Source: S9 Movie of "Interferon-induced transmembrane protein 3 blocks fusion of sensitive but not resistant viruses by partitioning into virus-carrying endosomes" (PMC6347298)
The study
The authors tag IFITM3, an antiviral protein of late endosomes, with fluorescent proteins and follow single virus particles entering living human lung epithelial A549 cells.

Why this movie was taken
It follows one particle in a cell stably expressing 2M-IFITM3-imTFP1, an oligomerization-defective mutant (F75A/F78A) tagged with mTFP1 (apparently the blue channel). The particle is an HIV-1 core carrying influenza A HA and NA (IAVpp), labelled with mCherry (red), which is free inside the particle, and YFP-Vpr (apparently green), which stays with the core; both together look yellow to white. In this assay, opening of a fusion pore would release mCherry into the cytoplasm while YFP-Vpr remains. Viruses were bound in the cold and entry started by adding warm buffer. Widefield Z-stacks were taken every 6-8 s; the printed clock runs from 0 to about 24 min. Playback is slowed for part of the movie, and white arrows are the authors'. Single panel. Scale bar 4.1 µm.

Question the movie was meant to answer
How does the particle move relative to the mutant IFITM3 signal, and does it release its content, and if so where and when?

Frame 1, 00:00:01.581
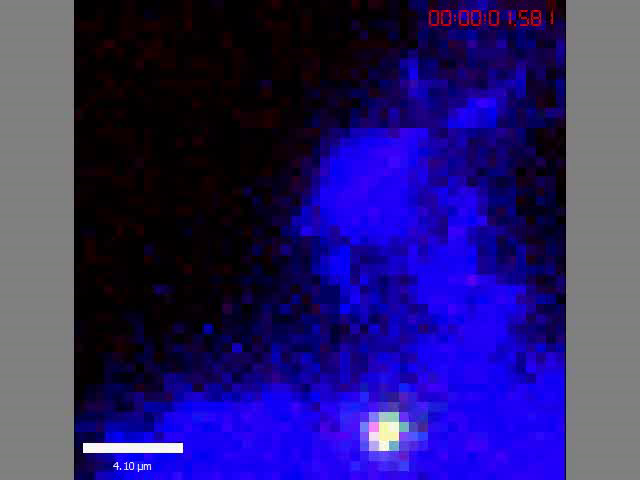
An influenza-type particle is starting its journey into a lung epithelial cell that carries a mutant form of an antiviral membrane protein. Its HA binds sialic acid on the cell surface, and the cell normally takes such a particle up by endocytosis and carries it inward as the compartment acidifies. In late endosomes, low pH refolds HA, which merges the viral and endosomal membranes and opens a pore for the core. Wild-type IFITM3, concentrated in those endosomes, still allows lipid mixing with influenza virus but blocks release of the viral content [PMC3974867]. The F75A/F78A mutant tests whether a version that has lost antiviral activity still does so. It was made as an oligomerization mutant, but FRET measurements in living cells did not find that these changes stop oligomerization [PMC7665892], so the cause of its weakness is open. An opened pore would let free mCherry escape and dilute into the cytosol, leaving core-bound YFP-Vpr behind.

At about 1.6 s after the clock starts, the particle is still sealed: mCherry and YFP-Vpr coincide in one compact spot. The cell holds the mutant IFITM3 in broad, patchy areas, probably crowded endosomes blurred together in widefield, with little signal toward what is probably the cell's edge or beyond. The particle lies over one such area, but the mTFP1 there is too bright and diffuse to show local enrichment. So soon after warming the particle is probably still at the plasma membrane, so this overlap does not show that it is inside an IFITM3-bearing endosome.

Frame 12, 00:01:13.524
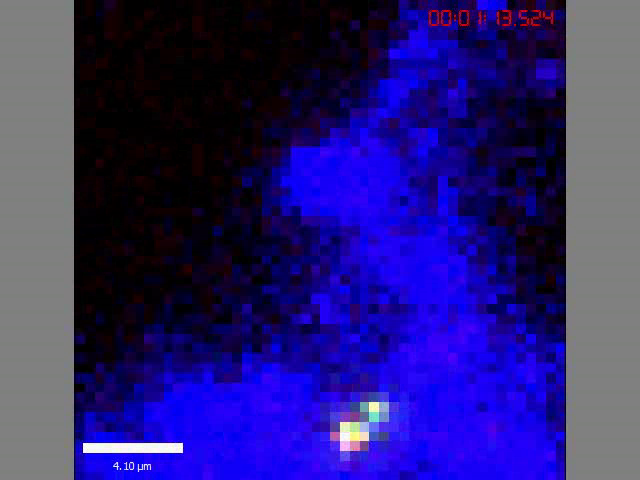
What looked like one particle probably contains two virus-bearing objects that are now separating. The single spot first lengthens, then by about 1 min 13 s resolves into a brighter body and a dimmer one roughly 1.4 µm apart. Two particles, in the same or neighbouring carriers, could be pulled apart as the cell moves or sorts them, so my earlier reading of one compact particle was probably too simple. A small offset from taking the channels in sequence could exaggerate their mismatch.

No content release is evident. mCherry remains strong with YFP-Vpr in the brighter body; the dimmer one is weighted toward YFP-Vpr but still appears to hold some mCherry. This gradual separation does not look like an opened pore, which should make mCherry fall while the core stays put.

Meanwhile the mutant IFITM3-rich areas shift and reshape by about a micrometre, consistent with mobile endosomes. Part of the particle's similar displacement may therefore be movement of the whole cell. Entry into an IFITM3-bearing compartment remains unproven.

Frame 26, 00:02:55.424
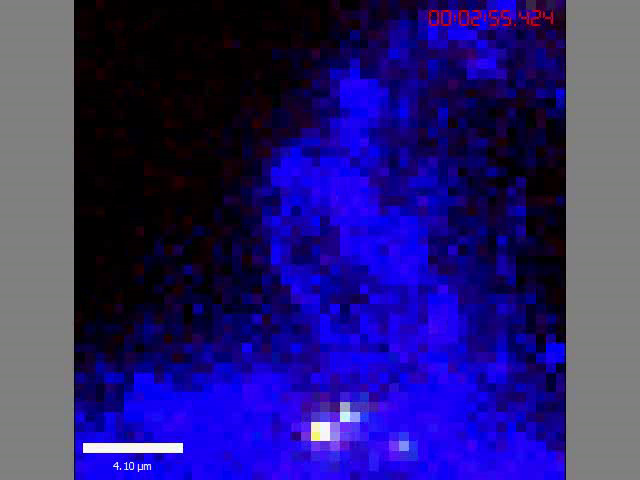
The two virus-bearing objects now travel as a pair rather than drifting steadily apart: their spacing stays between about 1.1 and 1.7 µm while both move about 1.2 µm in the same direction. They may sit in one carrier or in neighbouring carriers. The mutant IFITM3-rich region shifts about 0.9 µm the same way and lengthens, so movement of the cell or its cytoplasm could carry both, without motor-driven transport.

Neither object shows content release. mCherry stays with YFP-Vpr in the brighter one, and the dimmer one's changing balance goes both ways, as expected from sequential channels and a weak signal, whereas pore opening should leave mCherry lastingly low.

At 2 min 49 s the dimmer object bulges to one side, and 6 s later a faint third object carrying both labels lies about 3 µm from the pair. It may have split from the dimmer object and moved off quickly, or be another particle coming into view. Overlap with IFITM3 remains too diffuse to place any of them inside an endosome.

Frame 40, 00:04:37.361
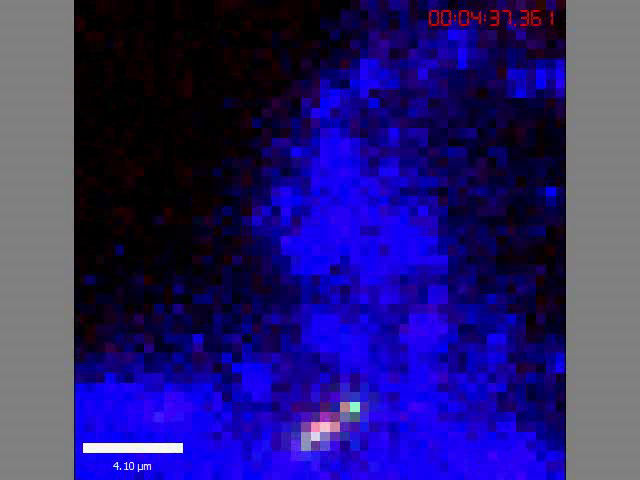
The two virus-bearing objects have stopped travelling, and the brighter one is stretching into at least two parts. The dimmer object stays within about 0.6 µm of its place. By 4 min 37 s the far part of the brighter body lies about 2 µm from it, with a nearer mCherry-weighted part in between. The signal joining the pair is therefore more likely a small additional particle or fragment, blurred with its neighbours, than a membrane tether. The mutant IFITM3 region beyond them keeps reshaping, its darker interior partly filling in, so the pair is not simply following it.

Content release is not established. The brighter body dims but keeps its mCherry. The other object stays weighted toward YFP-Vpr, yet its mCherry fluctuates around a steady level from 4 min 1 s to 4 min 37 s, so unequal loading or channel offset explains the bias better than an opened pore.

The third object persists at 3 min 7 s, apparently moves about 1.5 µm in the next 6 s to the border of the field, and is then out of view. Its loss of both labels does not indicate fusion, which should leave YFP-Vpr.

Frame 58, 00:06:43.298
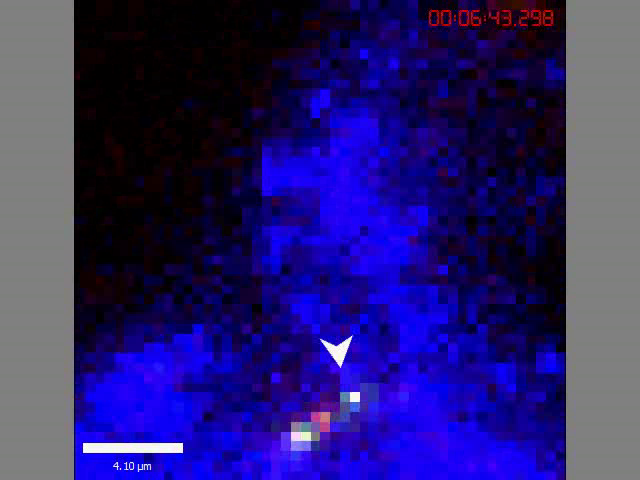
The virus-bearing object that the authors now mark still holds its content. Its apparent YFP-Vpr bias fluctuates, and at 5 min 19 s and again at 6 min 43 s mCherry is strong enough beside YFP-Vpr to make it look mixed. Its total mCherry varies from view to view but shows no lasting fall, so nothing here suggests an opened pore. The arrow, clear from 5 min 37 s, probably identifies the particle to follow rather than a release.

The other body slips slowly away from it, widening the spacing between their brightest points from about 2 to 2.7 µm, so the two are not tightly tethered. Between them persists a small mCherry-weighted signal, consistent with a particle or fragment with little YFP-Vpr.

The mutant IFITM3 region beyond the pair keeps reshaping while the marked object barely moves. mTFP1 at the object is no higher than in its surroundings, and the IFITM3 signal is too coarse to show whether they share an endosome.

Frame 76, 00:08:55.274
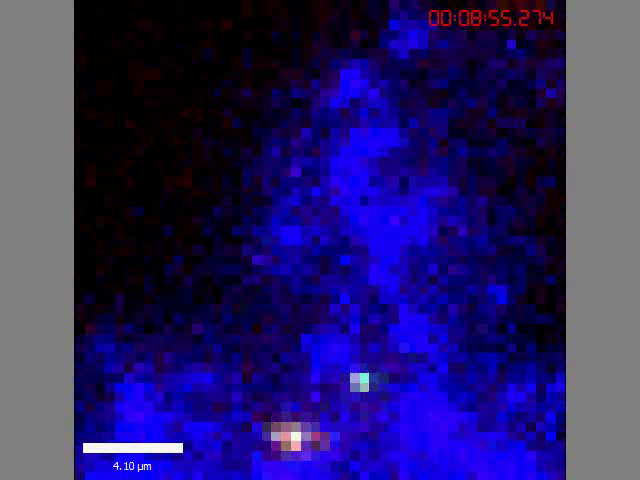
The marked virus-bearing object is parting from its neighbour and still has not released its content. It moves only about 0.7-0.9 µm, away from the other body and toward the mutant IFITM3-rich region, while the spacing widens from about 2.6 to 3.7 µm. The two are therefore probably in separate carriers. The small mCherry-weighted signal that lay between them stays with the other body and draws in against it, as a separate particle or fragment would.

In the marked object, mCherry looks stronger in some views and weaker in others, but its total never drops toward background and is the same at 8 min 55 s as earlier in the interval. The apparent weakening is therefore flicker or channel offset; a fusion pore would remove mCherry lastingly.

The IFITM3-rich region narrows and reshapes, probably as endosomes move or leave focus, with fading of mTFP1 contributing. Signal around the marked object is no stronger than in the neighbouring cytoplasm, so no mutant IFITM3 visibly gathers on it.

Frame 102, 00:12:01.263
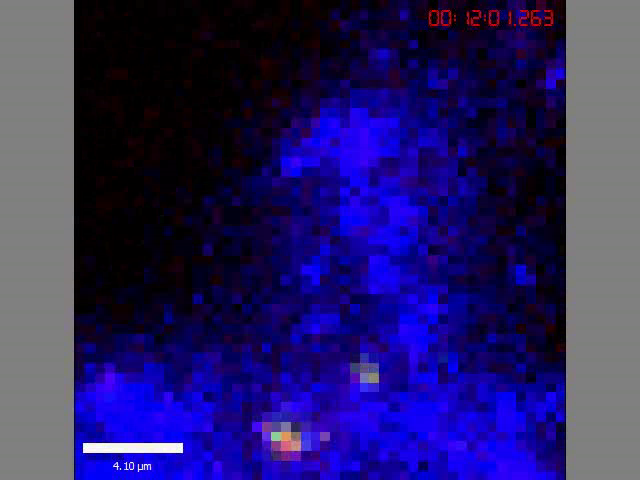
The marked virus-bearing object most likely remains sealed, sitting in a carrier that barely moves. It creeps only about 0.4 µm in three minutes, much slower than sustained motor-driven transport, while its spacing from the other body widens to about 4.3 µm or slightly more, supporting separate carriers. It looks weighted toward YFP-Vpr at 10 min 1 s and 11 min 31 s, but its mCherry never approaches background and is as strong at 12 min 1 s as at 9 min. A fusion pore would not leave mCherry in place. Averaged over the interval, both labels lose some brightness, mCherry mildly and YFP-Vpr by about a quarter, which fits bleaching or defocus; mild acidification could add to the YFP loss.

The other body keeps both labels in adjoining, unequal spots, so it may be a cluster of particles.

The mutant IFITM3 region pushes out a lobe that separates and rejoins, probably through endosome movement. The marked object lies at the border of IFITM3-rich areas, without distinct IFITM3 accumulating around it.

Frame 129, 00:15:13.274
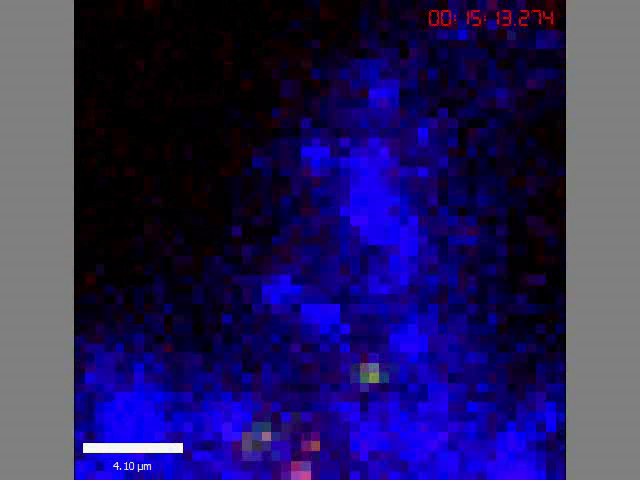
The virus cluster beside the marked object comes apart, while the marked object stays in place and probably sealed. By 12 min 37 s the cluster divides into a YFP-Vpr-weighted part and a brighter mCherry-weighted part. The latter moves about 1.4 µm toward the border of the field, so they are about 2.4 µm apart by 15 min 13 s, with a smaller mCherry-weighted spot beside them. The mCherry-weighted part also carries clear YFP-Vpr at 13 min 25 s. This supports several particles with unequal labelling, sorted into separate carriers or parting on shifting membranes. It is not the signature of fusion: freed mCherry should spread through the cytosol, yet here it stays in compact spots, and the YFP-Vpr-weighted part still shows some mCherry.

The marked object wavers by up to about 0.5 µm and ends where it began. YFP-Vpr dominates strongly at 14 min 13 s, but mCherry stays well above background throughout, again arguing against release.

Mutant IFITM3 patches separate and re-form, consistent with moving endosomes. The nearest newly distinct patches lie about 3 µm from the marked object, and none visibly engulfs it.

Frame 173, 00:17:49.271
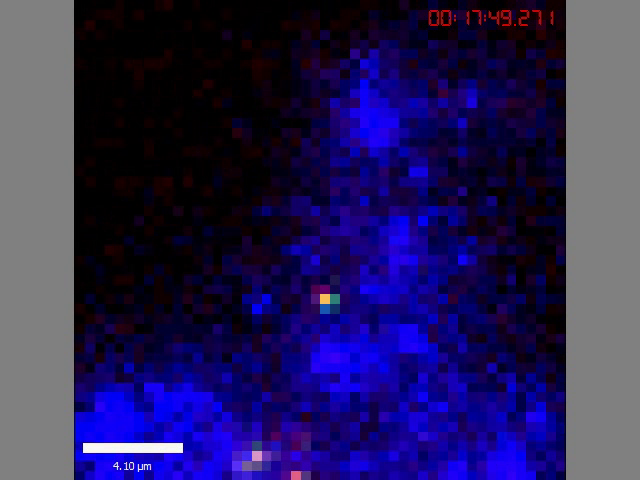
The marked virus-bearing carrier has switched from near-immobility to rapid transport, with its content still inside. It stays put until 16 min 25 s, hops about 1.8 µm by 16 min 37 s, and lingers there until about 17 min 13 s. From then it covers about 8 µm of path in 36 s, mostly 1.1-2.2 µm per 6 s and up to about 0.37 µm/s, with one pause and sharp turns. The other viral bodies barely move, so this is not drift of the whole cell. The speed fits motor-driven transport of an endosome, probably on crossing microtubules, though the tracks are unseen.

mCherry is as strong during the run as before it, so no release has occurred. The labels now sit side by side, as expected when sequential channels catch a moving particle. The supposedly YFP-Vpr-weighted neighbour also shows clear mCherry, so that bias was not stable.

The carrier crosses IFITM3-rich areas, and mTFP1 at the particle rises above most of its surroundings at 17 min 25 s and 17 min 43 s. By 17 min 49 s it is back to the local level, so the carrier probably passes through mutant IFITM3 rather than hauling much of it along.

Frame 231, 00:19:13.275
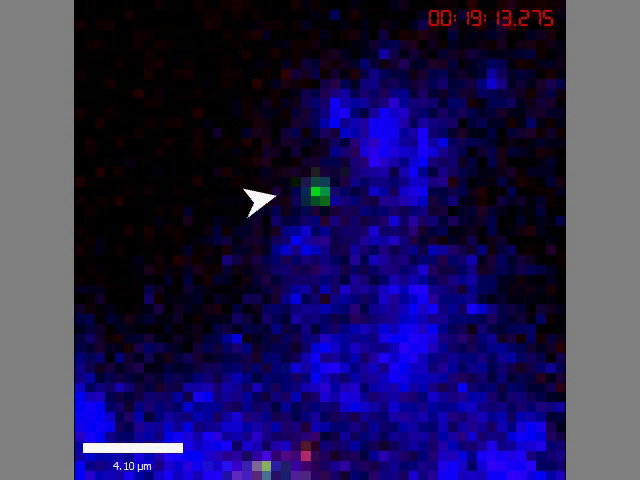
The marked particle has very probably fused with its endosome, opening a pore that let its free mCherry escape within about 6 s. The carrier first shuttles back and forth, covering as much as 2.8 µm in 6 s (about 0.46 µm/s). From 18 min 13 s it advances about 4.3 µm toward the probable cell edge and stops there by 18 min 37 s, with mCherry still beside YFP-Vpr. By 18 min 43 s, with the core displaced by only about 0.3 µm, its mCherry has dropped to background, and it stays there through 19 min 13 s. The neighbouring viral bodies still show mCherry, so that channel has not failed, and the compact core argues against defocus. YFP-Vpr is no brighter after release than just before it, so the movie gives no sign of YFP recovering from acid.

At 18 min 31 s the still-sealed particle overlaps a small mutant IFITM3 patch. It has moved off that patch by 18 min 37 s, when mTFP1 at the particle is no higher than around it, and the patch lies about 1 µm from the core at 18 min 43 s. Faint mTFP1 reaches the core at 18 min 49 s but does not persist. Release thus followed a brief encounter with mutant IFITM3, without detectable IFITM3 staying on the particle; a dim amount in the fused endosome remains possible.

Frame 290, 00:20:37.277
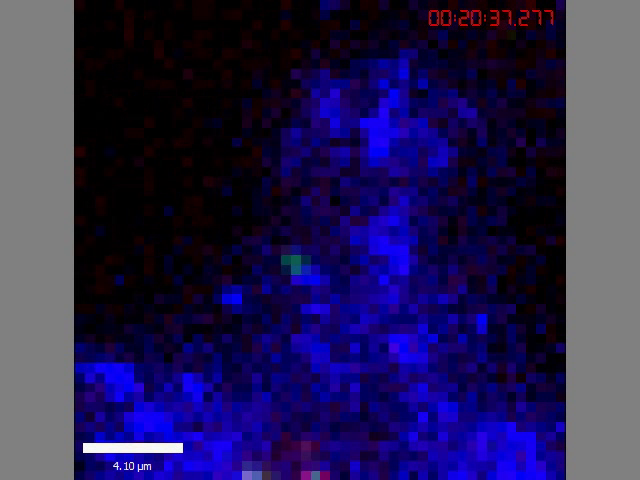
The YFP-Vpr core keeps moving after fusion and never regains mCherry, which strengthens the case for a lasting fusion pore. No mCherry above background returns to it through 20 min 37 s, almost two minutes after release, while the neighbouring viral bodies keep theirs.

The core stays nearly still until 19 min 43 s, then runs about 4.3 µm back toward those neighbours in 18 s, at a steady 0.2-0.27 µm/s. It afterwards wanders about 0.3-1.5 µm between views, changing direction. The neighbours shift far less, so this is not whole-cell drift. The sustained, one-way run fits motor transport better than diffusion, but the cargo could be the fused endosome or the core freed into the cytosol; the movement alone does not decide.

YFP-Vpr dims during the run, recovers by 20 min 1 s, and then fluctuates at a lower level, probably from focus changes. Mutant IFITM3 patches come and go beside the core, but none clearly travels with it.

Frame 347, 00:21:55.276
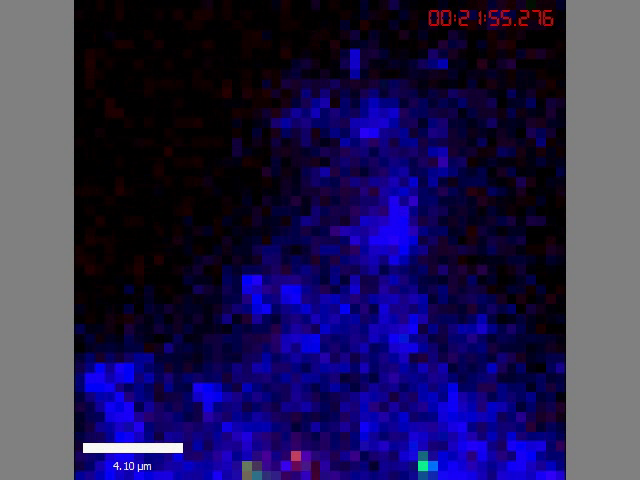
The YFP-Vpr core switches from hovering to what is probably fast, motor-driven transport deeper into the cell, still without mCherry. It stays within about 1.5 µm until 21 min 13 s, when it is compact and bright. It then covers about 3.6 µm in 6 s, roughly 0.6 µm/s, and faint YFP signals in each later view trace a stop-and-go path to a point about 11 µm away by 21 min 43 s. From there it is already turning back, bright again, by 21 min 55 s. Such a consistent track makes free diffusion in crowded cytoplasm unlikely. The motor could be pulling the fused endosome or the freed core, since HIV-1 capsids can bind dynein directly [PMC12175901]. The core's dimness along the path fits travel through other focal depths, and its identity is probable rather than certain.

Roughly three minutes after release, mCherry has not returned, whereas the slower neighbours retain theirs. mTFP1 at the core is above most of its surroundings at 21 min 43 s and 21 min 49 s but back to the local level at 21 min 55 s, so stable co-transport with mutant IFITM3 remains unproven.

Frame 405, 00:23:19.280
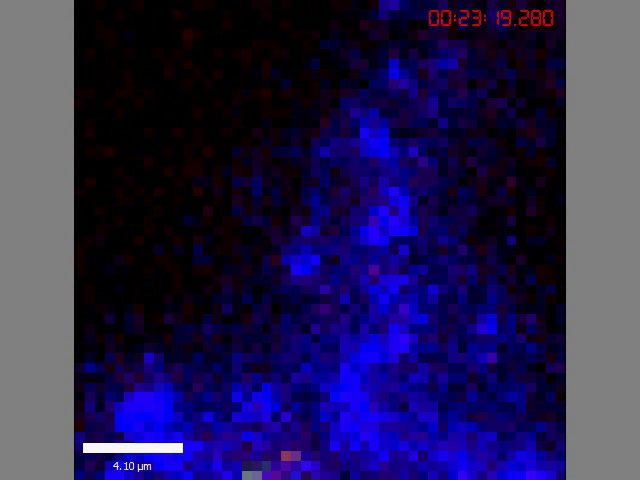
The YFP-Vpr core probably reverses and runs outward along the cell, consistent with motor transport on microtubules. After 22 min 1 s it covers about 5.7 and then 6.2 µm in successive 6 s intervals, close to 1 µm/s, followed by about 4 and 2.5 µm. By 22 min 25 s it lies beyond the visible mutant IFITM3. It then turns back, 2.4 µm inward by 22 min 31 s and about 0.9 µm more by 22 min 37 s. Two-way movement suits opposing motors. Purified dynein moves HIV-1 cores at only about 0.16 µm/s [PMC12175901], so these faster runs may favour the fused endosome as cargo, although HIV-1 also moves both ways in cells.

No mCherry returns through 22 min 37 s, about four minutes after release, so the pore remains the best explanation. The core overlaps mutant IFITM3 at 22 min 7 s but carries no evident mTFP1 six seconds later or beyond, which weakens stable co-transport and argues against strong YFP bleed-through.

From 22 min 43 s the core is not seen, while neighbours still show mCherry. It vanishes at full brightness within 6 s, whereas YFP-Vpr is usually shed gradually over minutes after fusion [PMC4625717], so it probably left the field or focus.

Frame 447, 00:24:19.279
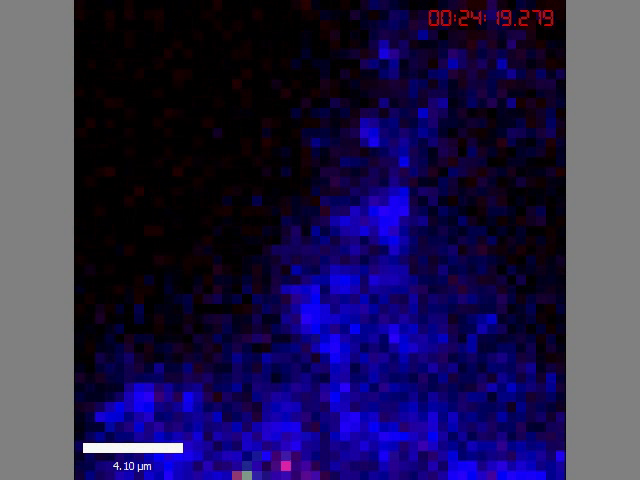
The YFP-Vpr core does not reappear by 24 min 19 s, so its fate after fusion stays open; its abrupt disappearance fits leaving the field or focus better than gradual loss of Vpr. Either way, the evidence for fusion remains the lasting mCherry loss between 18 min 37 s and 18 min 43 s.

The neighbouring viral bodies still in view move less than about 0.5 µm and show compact mCherry, one of them mixed with YFP-Vpr. They therefore have probably not opened pores, and general bleaching cannot explain the earlier loss. Why they stay sealed is unknown; they may not have reached suitably acidic endosomes.

The mutant IFITM3 compartments keep remodelling. A patch near the probable cell edge gives way to a strand roughly 4-5 µm long by 23 min 55 s, which shifts inward and is more diffuse by the end. Endosomes lining up along a track or a tubulating membrane could produce this. One release soon after a brief encounter with mutant IFITM3 is compatible with a weakened block but cannot prove one, because the particle need not have been inside an IFITM3-bearing endosome.

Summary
HA refolds in acidic endosomes and fuses the viral and endosomal membranes. A fusion pore frees mCherry, while YFP-Vpr stays with the core. Wild-type IFITM3 allows lipid mixing but blocks content release in other work [PMC3974867].

At 1.6 s the virus looked like one compact particle over diffuse mutant IFITM3. By 1 min 13 s it had resolved into at least two objects. The one later marked barely moved from about 4.5 min to 16 min 25 s and kept its mCherry throughout, so it probably stayed sealed while its neighbours separated from it. It hopped by 16 min 37 s, and from 17 min 13 s its carrier moved fast and back and forth, probably driven by motors. It stopped near the probable cell edge by 18 min 37 s, still sealed. By 18 min 43 s its mCherry was lost for good while compact YFP-Vpr remained, very probably by fusion. The core then alternated between hovering and fast runs, first inward and then outward at up to about 1 µm/s, and turned back before disappearing after 22 min 37 s. The neighbours that stayed in view kept mCherry to the end, while mutant IFITM3 compartments remodelled throughout.

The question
The movie answers this partly. Release is well supported: mCherry is present at 18 min 37 s, at background at 18 min 43 s with the core almost in the same place, and not seen again through 22 min 37 s, while neighbours retain it. Spread of mCherry through the cytosol was not itself seen.

The relation to mutant IFITM3 is less clear. The particle borders or crosses IFITM3-rich areas and overlaps a small patch at 18 min 31 s. It leaves that patch before release, and mTFP1 on it is then no higher than around it, with the patch about 1 µm away at 18 min 43 s. Release therefore followed a brief encounter with mutant IFITM3, without stable co-transport; a dim amount in the fused endosome cannot be excluded. In the authors' companion movies with wild-type IFITM3, one particle stays inside an IFITM3-positive endosome for about half an hour and keeps its mCherry, while another releases mCherry after only brief IFITM3 contact. The event here resembles the second, so by itself it does not show that the mutant lost its block. Nor is it settled that the mutations act through oligomerization, since FRET in living cells did not find oligomerization impaired [PMC7665892].

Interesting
1. The carrier began fast transport about 1.5 minutes before release, after a first hop two minutes before. Transport may deliver the virus to a more acidic, fusion-competent endosome, or the timing may be chance. Confidence is low to moderate. Many tracks aligned to release, with a pH sensor and nocodazole or dynein inhibition, would test it.

2. The YFP-Vpr core made long runs after fusion, up to about 1 µm/s, without steady mutant IFITM3. Motors may pull the fused endosome or the freed core. Motor transport is likely; the cargo is uncertain, though purified dynein carries HIV-1 cores at only about 0.16 µm/s [PMC12175901], which may favour an endosome. Labelling endosomal membrane and microtubules, with faster imaging, would separate these.

3. Neighbouring viral bodies stayed sealed while one nearby particle fused. They may sit in less acidic endosomes, carry less active HA or meet more IFITM3. The difference is fairly certain, its cause unknown. Single-particle pH measurement, HA labelling and comparison with IFITM3-null and wild-type cells would test it.

